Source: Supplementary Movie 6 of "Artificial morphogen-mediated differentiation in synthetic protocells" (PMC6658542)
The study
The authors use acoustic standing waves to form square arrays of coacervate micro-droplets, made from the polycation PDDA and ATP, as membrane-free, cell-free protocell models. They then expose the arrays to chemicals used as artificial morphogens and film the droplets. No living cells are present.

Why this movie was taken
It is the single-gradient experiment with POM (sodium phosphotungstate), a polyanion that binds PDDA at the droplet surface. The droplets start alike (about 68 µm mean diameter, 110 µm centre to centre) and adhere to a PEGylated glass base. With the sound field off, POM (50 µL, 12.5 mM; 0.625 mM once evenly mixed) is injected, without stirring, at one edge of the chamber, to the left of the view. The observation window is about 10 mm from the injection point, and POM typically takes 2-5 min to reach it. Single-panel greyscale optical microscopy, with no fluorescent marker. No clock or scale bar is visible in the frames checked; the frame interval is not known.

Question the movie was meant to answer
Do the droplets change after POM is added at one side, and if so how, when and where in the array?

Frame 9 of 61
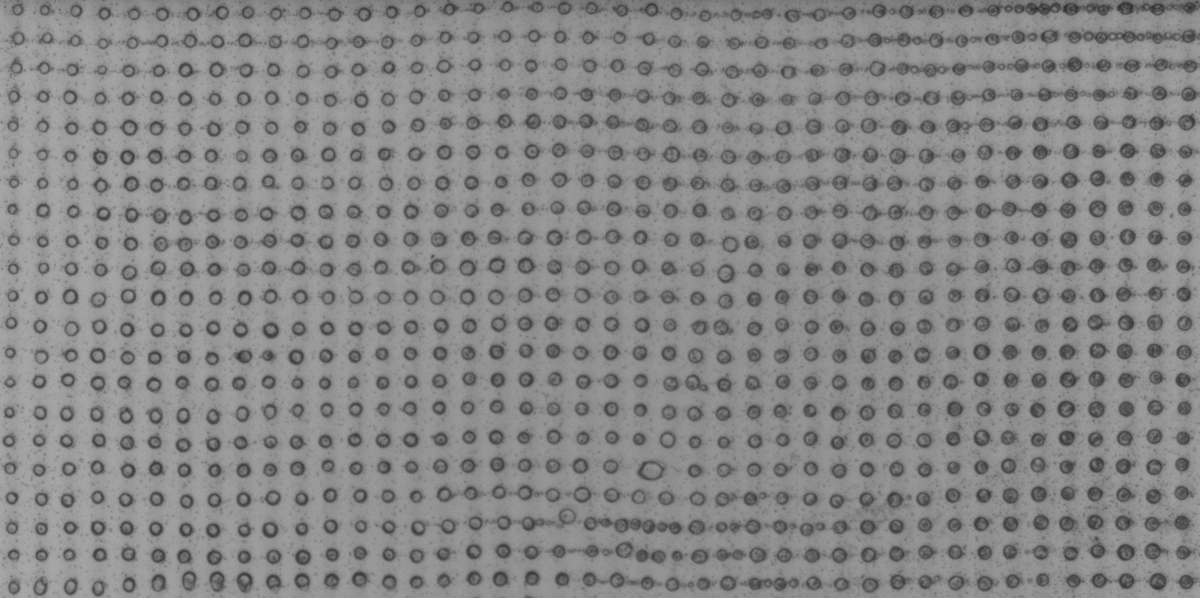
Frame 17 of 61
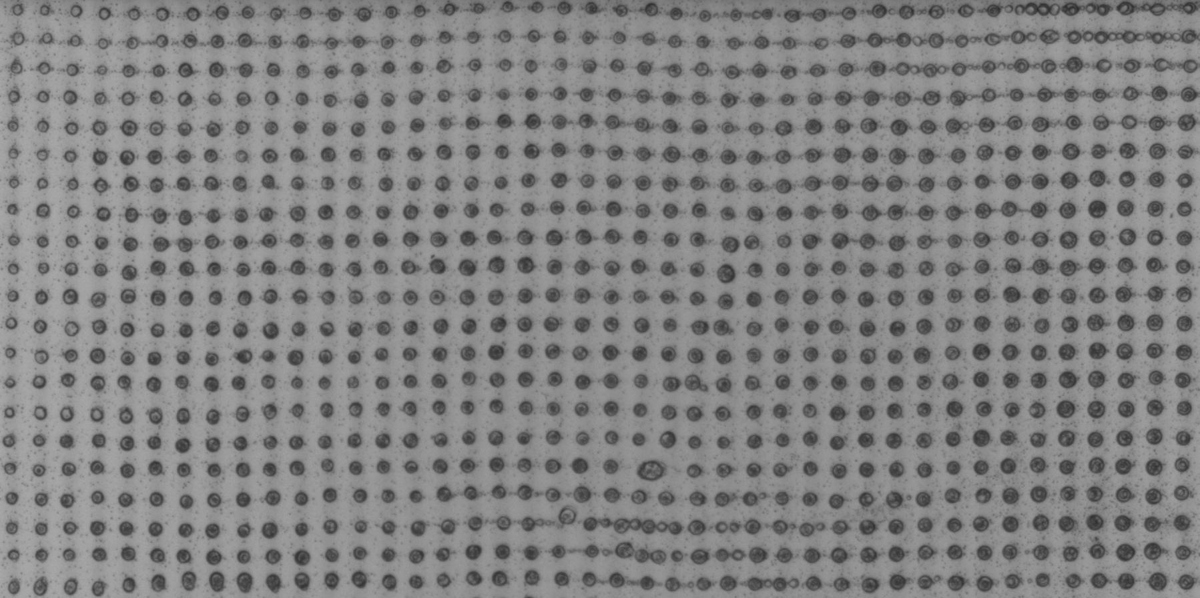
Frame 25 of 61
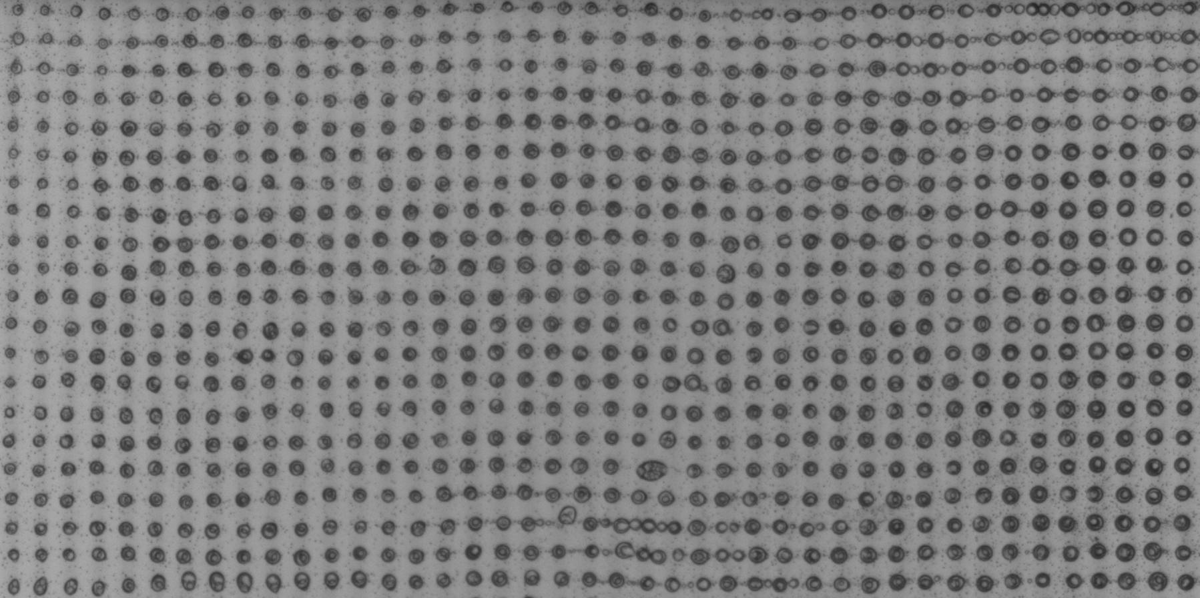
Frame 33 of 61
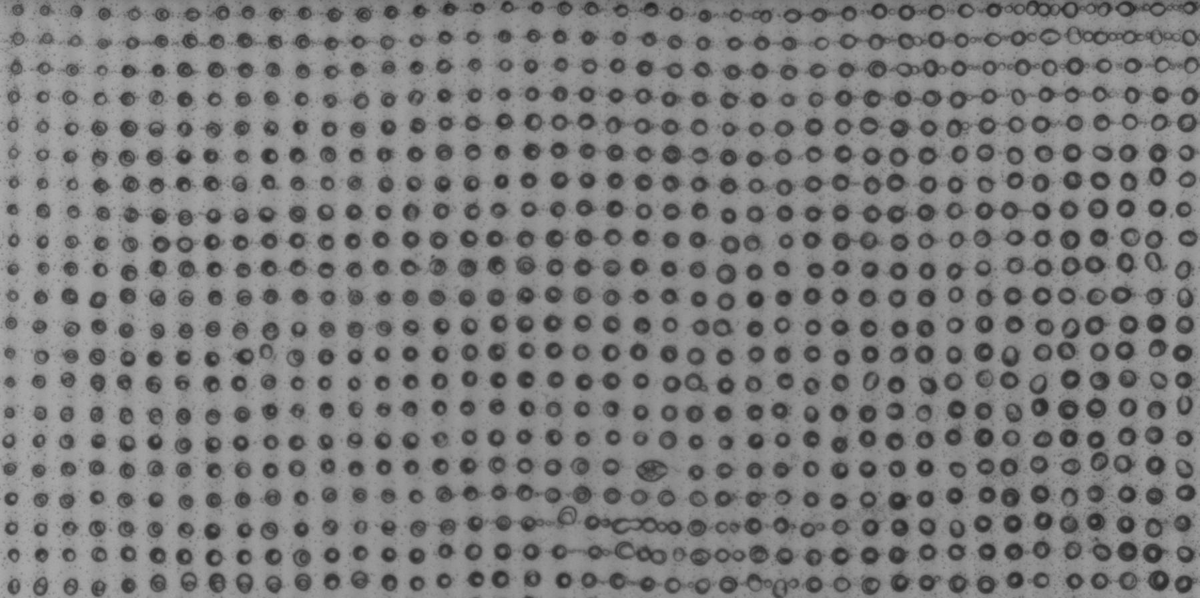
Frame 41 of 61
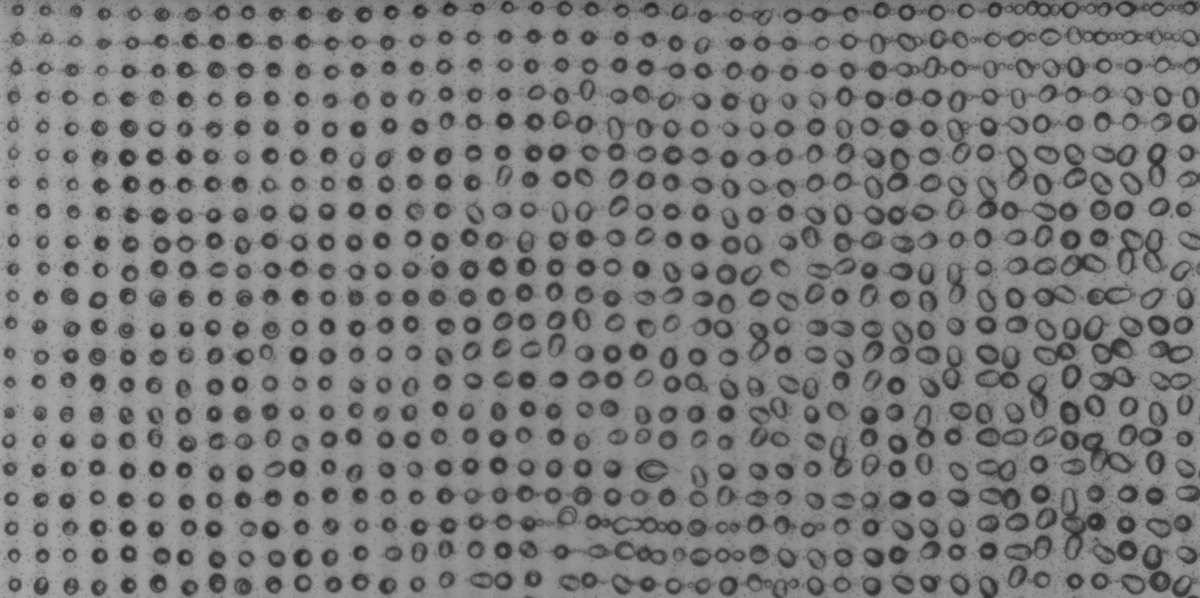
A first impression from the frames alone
Every stage starts at the end farthest from the stated POM source and travels back toward it. Seen: internal marks and mottling start at the right end (frames 5-9) and cover nearly all of the array by about frame 17. Pale lumens and then distortion follow in the same right-to-left order. A simple 'POM arrives, droplet reacts' model predicts the opposite. Inference: a high early dose near the source may make a dense skin and a salty bath that delay vacuoles. POM may also have flowed round the chamber, or the orientation record could be mistaken. Dose-delayed response would mean that a morphogen front can write a reversed timing pattern.

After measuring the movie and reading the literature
Droplets farthest from the chemical source change first
When a membrane-forming chemical is added on the left of a droplet array, the droplets on the right start changing about half a minute earlier and later steps also begin on the right, a backwards order that the authors plot and describe themselves, attributing it to slower change at higher dose.

The first reader was right about what is on screen. In Movie 6, POM is said to enter from the left, yet droplets at the right end become mottled first. In 798 of 798 usable droplets, the median moment of darkening falls from frame 14 at left to frame 8 at right, about 30 s, at fixed droplet size and in all three horizontal bands. The pale lumen follows in the same order in 768 of 798, with a lag of about 80 s. Ballooning also starts at right by eye; my detectors caught only 113 of 798, but in the same order.

In the one SDS-only gradient opened, the reaction starts beside the source and stops near mid-field. In Movie 10, with POM on the right, the order flips: mottling begins at left at frame 41 and reaches the right at frame 105, 814 of 814 droplets. SDS entering from the left confounds that movie.

The paper already says this. Its text states that droplets farthest from the injection edge transform first, in a contrary direction, because higher POM inhibits the transition. Supplementary Figure 19 plots every stage of this experiment by position and time, and the mottling contour too slopes right-first. Supplementary Figure 8 supplies the uniform-bath test: transformation time rises with POM, about 2.5 to 13 min. The 20 mM bath shows droplets collapsed for more than 6 min.

Some results do not fit neatly. The dose-delay rule was measured for the whole transformation. For the first step I find about 10 s from shrinkage to vacuoles at both 1 mM (25 droplets) and 2 mM (24 droplets), and the authors' simulation gives only about 2.6 mM difference across the window. At a 1.5 mM injection, Supplementary Figure 16c shows round vesicles at both ends, which a simple left-high gradient does not predict. So the left end may have seen a higher dose than simulated, the slow ramp may matter, or flow may carry some POM to the far end. POM was never imaged, so none of these is tested.

Verdict: observation confirmed in one array. Dose delay is well supported, but inferred, for later stages and unproven for mottling; wrong orientation is unlikely. The finding and its main explanation are in the source paper, so it scores low. What is left is why mottling itself runs backwards.

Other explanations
1. POM carried by flow reaches the right end early or from several sides (about 25% as a contributor to mottling; untested). For: the morphogen is injected at the chamber base, unstirred, with no tracer; in Movie 10 shrinkage, the first sign, also moves from the far end (radius minimum frame 46 at left, 91-101 middle-right); round vesicles at the far right in Supp Fig 16c. Against: Methods say slow injection to limit turbulence; final sphere/balloon positions fit high POM on the stated side in both gradient movies.
2. Orientation recorded wrongly (about 4%). Against: text, figures and legend agree, and the left domain is the high-dose form. Supp Fig 1 draws POM on the right, but for the two-morphogen layout.
3. Droplet size or focus gradient (about 3%). Against: order persists at fixed radius.
4. In Movie 10 only, SDS arriving from the left primes droplets; not excluded there, cannot apply to Movie 6.

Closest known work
PMC6658542 (source, opened): same experiment, same reversed order, same dose-delay explanation; what is left is only that the mottling step is not explained separately from later steps. PMC9910039 (review by the same group, passages opened): restates POM-driven vesicles and gradient arrays; passages read do not mention reversed timing. PMC6941959 (Ru-POM vesicles, abstract opening only) and PMC5059748 (acoustic coacervate arrays with a reactant gradient, abstract opening only): related chemistry and arrays, no reversed POM timing in what was shown.

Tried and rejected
Shrinkage as a marker of POM arrival in Movie 6: changes of 1-2.5%, mixed with mottling, not usable. First onset detector on Movie 10 fired on the 3 px early drift; re-referenced to frame 30. Two automatic balloon detectors were insensitive (83 and 113 of 798). Radius tracking at 20 mM failed; that bath is judged from frames and texture. Size as the cause: rejected overall, though within the right half larger droplets do mottle slightly later (rho 0.3-0.56), which works against, not for, the right-first order.

